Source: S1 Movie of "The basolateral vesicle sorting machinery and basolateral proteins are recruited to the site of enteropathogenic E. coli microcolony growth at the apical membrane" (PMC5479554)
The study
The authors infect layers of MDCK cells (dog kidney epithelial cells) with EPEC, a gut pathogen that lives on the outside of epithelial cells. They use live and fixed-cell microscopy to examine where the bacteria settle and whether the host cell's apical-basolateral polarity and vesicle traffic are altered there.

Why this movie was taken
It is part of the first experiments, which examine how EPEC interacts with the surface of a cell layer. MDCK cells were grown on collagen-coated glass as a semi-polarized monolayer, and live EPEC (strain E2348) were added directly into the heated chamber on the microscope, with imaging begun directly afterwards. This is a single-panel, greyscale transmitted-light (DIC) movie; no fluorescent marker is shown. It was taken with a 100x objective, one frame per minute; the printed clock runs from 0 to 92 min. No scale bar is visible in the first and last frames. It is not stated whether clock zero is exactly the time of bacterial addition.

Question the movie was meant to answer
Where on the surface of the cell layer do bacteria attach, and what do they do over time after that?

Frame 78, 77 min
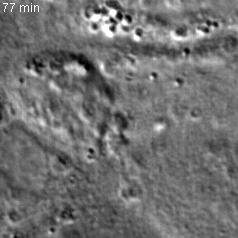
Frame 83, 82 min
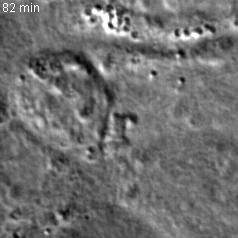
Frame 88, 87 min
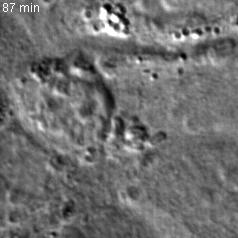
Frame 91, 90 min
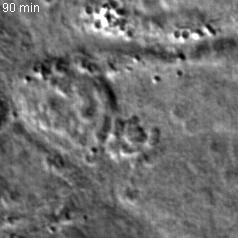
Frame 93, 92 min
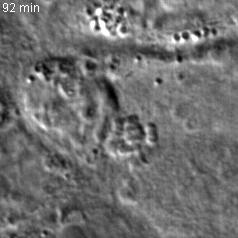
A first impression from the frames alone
A probable microcolony appears in one minute beside the long-anchored pair and stays. At 86 min the site holds the anchored oval and one round body about one and a half bacterial lengths away. At 87 min a lobed cluster fills the gap, and it is still there at 92 min. Division cannot produce several bodies in one minute. A pre-formed pilus-bound group probably landed next to the resident bacterium rather than on the much larger open apical surface. This would mean that a resident marks or alters a site for later arrivals, and that microcolonies at borders can begin by recruiting aggregates as well as by clonal growth. Chance landing and a collapsing host bleb remain possible.

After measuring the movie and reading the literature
A bacterial cluster arrives within one minute
In one movie, a clump of gut bacteria appears within one minute beside bacteria already stuck at a cell corner, too fast for growth, so this example of a new colony includes arrivals from outside; whether the earlier bacteria attracted them is untested.

What cannot be said comes first. This is one event at one site in one movie, and no landing rate could be measured: host vesicles swamped the detector. The claim that a resident bacterium marks the site for later arrivals is therefore untested.

The event itself is real. EPEC grows in small packed colonies on epithelial cells, and the source paper uses this movie to show one bacterium attaching, moving to a corner where three cells meet and establishing a microcolony. At clock 86 min the site holds the resident and one round body on its right. At 87 min a lobed cluster about 4 µm across fills the gap and it remains in all six final frames. Site correlation between neighbouring frames falls to 0.44, the lowest of 92 steps, while a control area stays at 0.90. The final pattern is absent before and then builds through 0.42, 0.56 and 0.71, so the group re-packs over a few minutes. One lobe becomes a plain rod.

Two further details were missed in the first reading. A single rod had joined the resident at 82 min and stayed beside it as a round body. In the frame just before the cluster, a broad out-of-focus glow lies 3.5 µm away, over three times the maximum at that spot in the first 80 frames. It may be the approaching clump; one frame cannot prove identity, and a smaller glow at 77 min led to no landing there.

Some measurements are weaker. Textured area and outline rise only modestly because host texture is included, and a three-frame change score puts earlier movements of the first bacterium higher. How much of the final colony arrived and how much grew cannot be counted.

The best explanation is that a loose, ready-made group came from the medium. Division is too slow; several singles in one minute remain possible. This is expected behaviour: EPEC autoaggregates in DMEM and forms adherent groups of five or more in 45 minutes through bundle-forming pili, and these bacteria were grown in DMEM beforehand. The corner is also a favoured kind of place, since 76 of 102 first attachments were at cell contacts. Two-colour Citrobacter colonies in mice are clonal; Salmonella gathers at sites altered by earlier bacteria. The other movie starts too late to test this.

Fig 1A jumps from 82 to 92 min, so the arrival is not visible there. What is left is a modest correction: this example includes arrival, not growth alone.

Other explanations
Several single swimmers within the same minute (about 12%): one single did arrive at frame 83, and one frame per minute cannot separate these; the compact body and broad overhead patch favour a clump.
Host bleb or ruffle (about 5%): could appear fast and no membrane marker exists; lobes are bacterium-sized and one becomes a rod.
Focus shift revealing hidden bacteria (about 2%): control correlation unchanged and the gap is clean in frames 84-87.
Clonal growth as the cause of the jump (under 1%): too fast. The resident may still have divided earlier and contributed members.
Splice or drift (under 1%): checks.

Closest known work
Nearest: PMC4810605 (opened). Same: EPEC groups of five or more on HEp-2 cells after 45 min, and autoaggregation in DMEM culture, both linked to bundle-forming pili. Differs: fixed endpoint, no resident, no landing seen. Left as new: one live view of a group settling beside resident bacteria at a junction.
PMC5684527 (opened at passages): states that these pili mediate autoaggregation and microcolony formation; cites Bieber 1998 and Knutton 1999 on aggregates (neither opened).
PMC2642725 (opened): Neisseria meningitidis forms pilus aggregates in suspension; other species.
PMC3406100 (opened): Salmonella dock at ruffles raised by earlier bacteria, helper and reporter strains; other mechanism and organism.
PMC5507559 (opened): two-colour Citrobacter rodentium microcolonies in mouse colon are clonal; speaks against recruitment in that setting.
PMC3167913 (opened): EPEC three-dimensional microcolonies attributed to the pilus; no arrival dynamics.

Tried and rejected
Landing rates: the transient detector returned 1,301 objects (449 in the right part of the field), mostly host vesicles and texture, so no rate could be given. Area of the cluster: textured area and outline are dominated by host structure and rise little, so my earlier statement that the colony was mostly delivered is withdrawn. Three-frame change score: ranks this step seventh. S2 change scores were dominated by field edges and moving cells. Splice, drift, focus and repeated frames checked and rejected.

